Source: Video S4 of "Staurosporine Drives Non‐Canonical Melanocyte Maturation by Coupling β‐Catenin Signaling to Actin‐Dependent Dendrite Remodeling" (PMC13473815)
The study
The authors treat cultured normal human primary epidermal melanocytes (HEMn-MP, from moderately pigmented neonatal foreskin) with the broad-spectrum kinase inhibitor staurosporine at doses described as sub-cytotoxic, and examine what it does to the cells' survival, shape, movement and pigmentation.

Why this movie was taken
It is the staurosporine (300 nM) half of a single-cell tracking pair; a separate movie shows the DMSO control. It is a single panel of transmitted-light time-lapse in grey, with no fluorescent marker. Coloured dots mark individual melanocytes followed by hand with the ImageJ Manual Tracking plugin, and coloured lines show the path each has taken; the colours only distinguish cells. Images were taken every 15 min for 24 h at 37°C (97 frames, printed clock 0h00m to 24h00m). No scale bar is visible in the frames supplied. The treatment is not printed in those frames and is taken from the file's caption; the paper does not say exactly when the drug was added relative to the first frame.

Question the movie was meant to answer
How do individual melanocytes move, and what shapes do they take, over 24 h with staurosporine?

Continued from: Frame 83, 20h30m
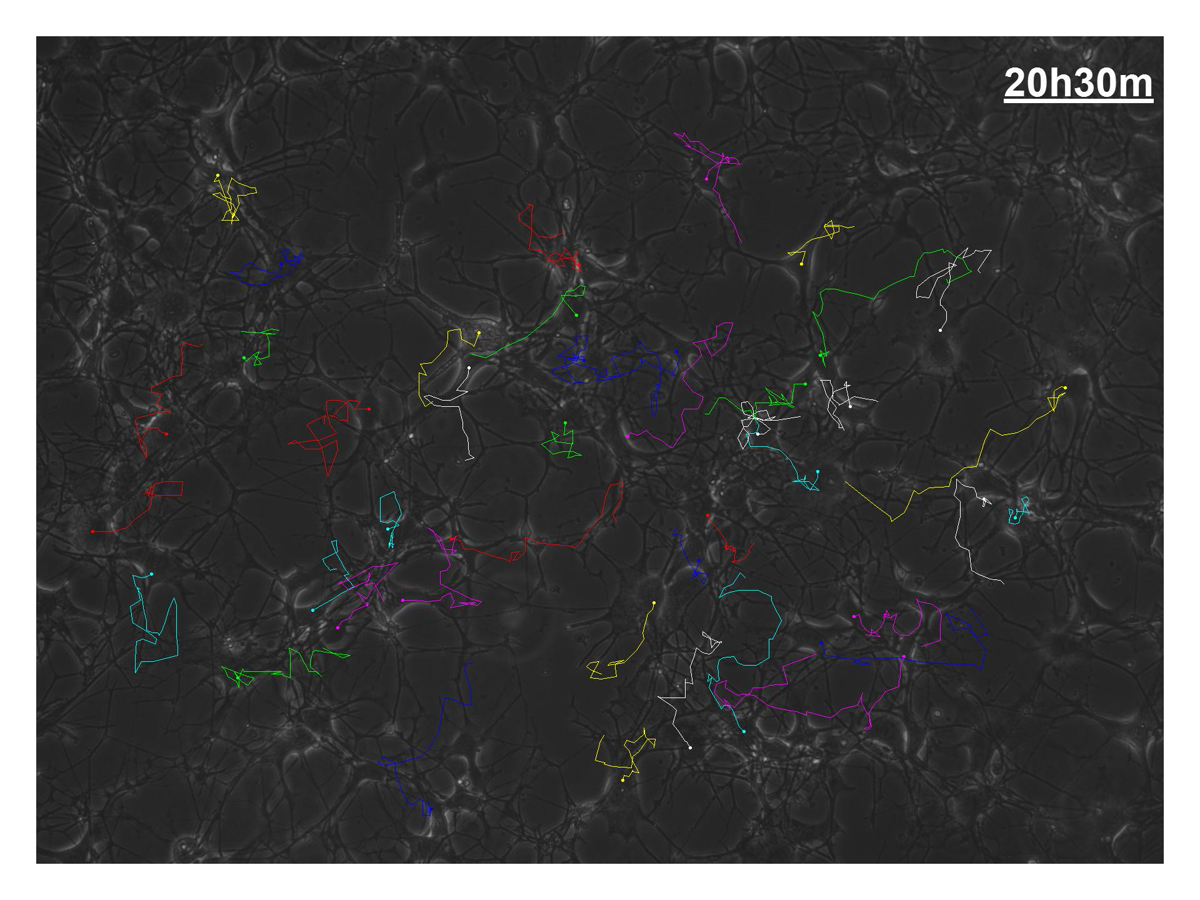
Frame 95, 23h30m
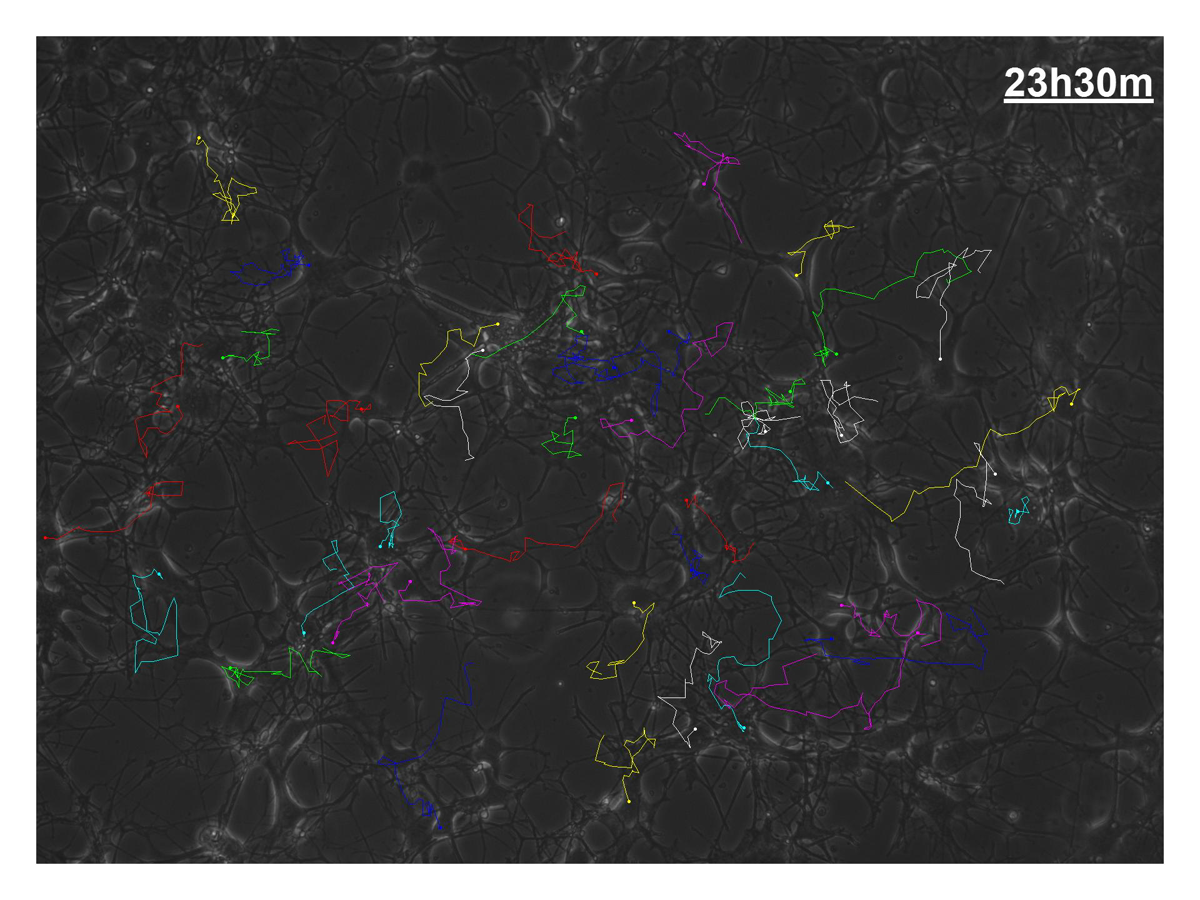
The melanocytes remain branched and attached, still shifting cytoplasm and bodies between arms. In the crowded lower-right field, bright concave edges gather around marked bodies by about 22h00m to 22h30m and weaken by 23h30m. At the right-hand hub, bright-edged arms become prominent again after their earlier dimming. Residual tension probably rises and falls locally nearly a day into the recording, although overlapping neighbours could contribute.

Near that hub, one body advances along a new direction from about 20h45m to 21h45m, holds there, then turns back by 23h00m. The right-hand cell steps a little beyond its earlier limit by 22h00m and is stepping back by 23h30m. One at far left only creeps outward until 23h00m, then makes its longest move by 23h30m, reaching the edge of the field. Another at upper left leaves its long-occupied patch. Some cells can therefore still relocate without a shared or lasting direction.

The refractile granules in the lower field become less conspicuous, so their increase at 20h30m does not support progressive fragmentation; focus may have contributed. Widespread blebbing or detachment is not evident, though shape alone cannot establish viability.

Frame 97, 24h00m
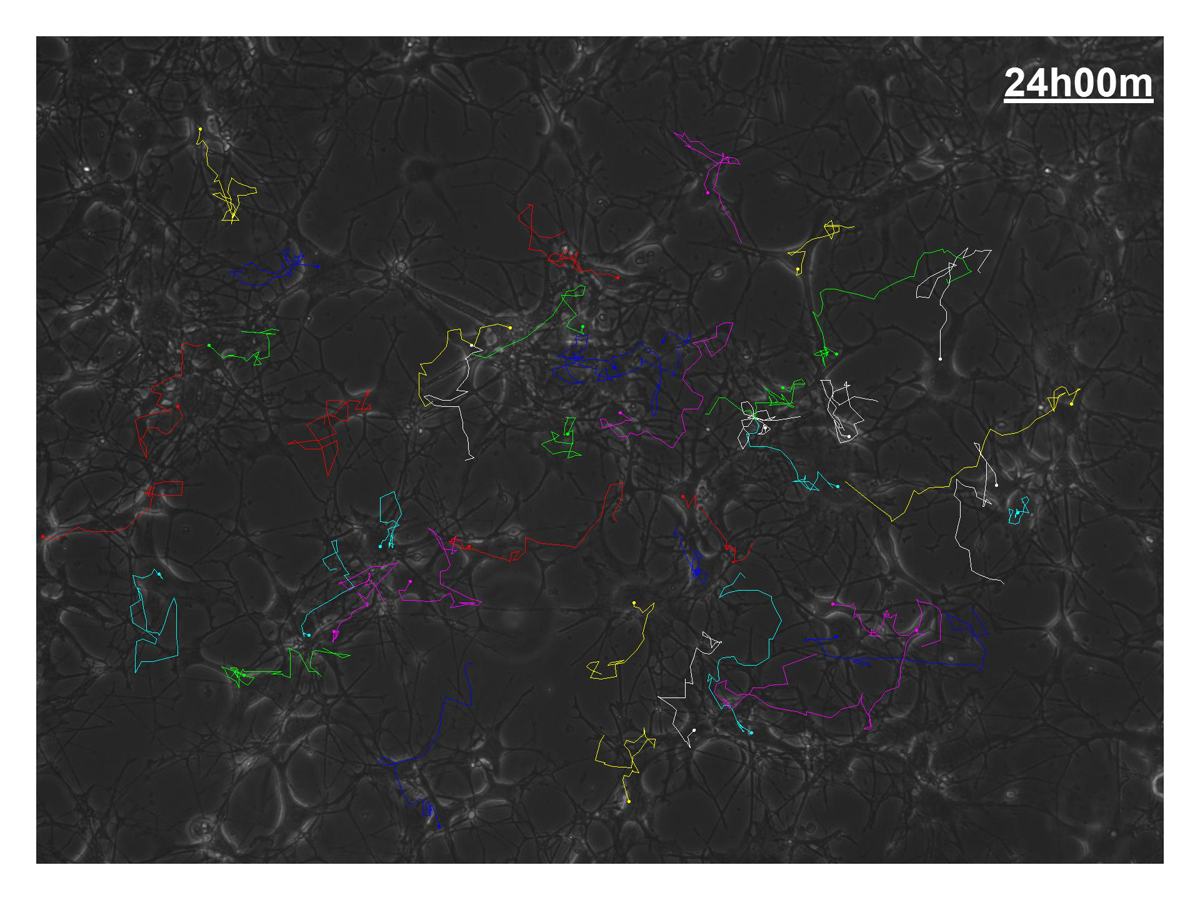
The melanocytes end the recording still branched, attached and moving their bodies in small, unshared steps. Over this half hour one left-hand body continues outward, as does one near the upper clearing, while its close neighbour steps back and a lower-left body folds back on its own path. The far-left cell and the long-running right-hand cell barely move, which fits well-anchored arms.

The accumulated paths show that "low-displacement" was too uniform a label: many cells form tight tangles, but several end far from where they began, mostly after turns and pauses. Cells in the DMSO movie also turn, reverse and shuttle along arms, so those habits need not come from the drug. Their drawn paths are roughly 1.4 times longer per cell over 24 h, if the two movies share a magnification, so the treated cells probably move less rather than in a wholly different way. Staurosporine suppresses polarity and locomotion in Walker carcinosarcoma cells too (PMC1978012).

A rounded, bright-rimmed profile at the right edge of the lower field appears only at 24h00m, so its identity is unresolved. Without widespread rounding or blebbing, the shapes are compatible with a sub-cytotoxic dose, but viability and pigmentation are not measured here.

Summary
Melanocytes balance actomyosin contraction, adhesion and outgrowth to set their shape and movement. Staurosporine inhibits many kinases that control this balance, including PKC, PKA and ROCK. At 0h00m the cells are already dendritic, many with thick spindle bodies and long arms. By 0h15m arms look knotted and spurred, and by 1h00m many bodies are thinning. Fine branches also grow into open ground by 2h45m, and the switch is largely complete by 4h15m. Weakened Rho–ROCK tension probably contributes, but concave edges suggest that some inward pull survives.

From then to 24h00m the branched network persists while its tips and strands remodel. Cell bodies step along arms, pause and reverse, and gather into compact stars that often spread again; one stays compact from about 6h15m to 9h45m and relaxes by 10h00m. Neighbours do this out of step, suggesting local control. Widespread rounding, blebbing or detachment is never evident, though viability is not measured.

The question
With staurosporine, the melanocytes change from spindle or flatter multipolar shapes into finely branched cells with thin or star-shaped bodies, and they keep moving without a shared direction. The frames at 0h00m and 4h15m show the shape change; those at 9h30m, 16h00m and 24h00m show the paths. Many cells form tight tangles, while several travel far, usually with turns and pauses. The movie answers the descriptive question clearly for overall shape but only partly for movement, because thin overlapping bodies make hand-tracking uncertain and no scale gives speed. In the DMSO movie arms also turn knobbly in the first hour, but the cells keep bright spindle bodies and long, sparsely branched arms to 24 h, so the lasting fine branching and body thinning are probably drug effects. Control cells turn and reverse too, with drawn paths roughly 1.4 times longer per cell if the magnifications match. One cell there rounds and divides at about 23h30m to 23h45m, whereas no clear division is seen here.

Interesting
1. Shape begins changing within 15 minutes, but individual spindles respond up to about 3.5 hours in. This suggests a direct cytoskeletal effect with cell-specific thresholds, although the first knotting of arms is shared with the control. The response also depends on cell type: in one study 316 nM staurosporine gave cone-derived cells neuron-like processes but not M21 melanoma cells (PMC4684327). I am confident of the timing and moderately of the mechanism. Test it with timed addition and washout, selective ROCK or PKC inhibitors, and phospho-myosin staining.

2. Compact stars repeatedly form where arms converge, then relax without detaching. Local contractility or cytoplasmic flow may cycle despite kinase inhibition. I am fairly sure of the reversibility but unsure of the cause, since cells overlap. Sparse membrane labelling, a RhoA biosensor and traction-force imaging would help, with blebbistatin testing the need for myosin.

3. Bodies move both ways along existing arms, as at the right-hand cell between 14h45m and 20h30m. Nuclei and cytoplasm may be hauled inside an anchored outline rather than the whole cell crawling. DMSO-treated cells also shuttle, so the drug may shorten or slow this movement rather than create it. My confidence is moderate. Two-label imaging of nucleus and membrane, with dynein or microtubule inhibition in treated and untreated cells, would separate these.

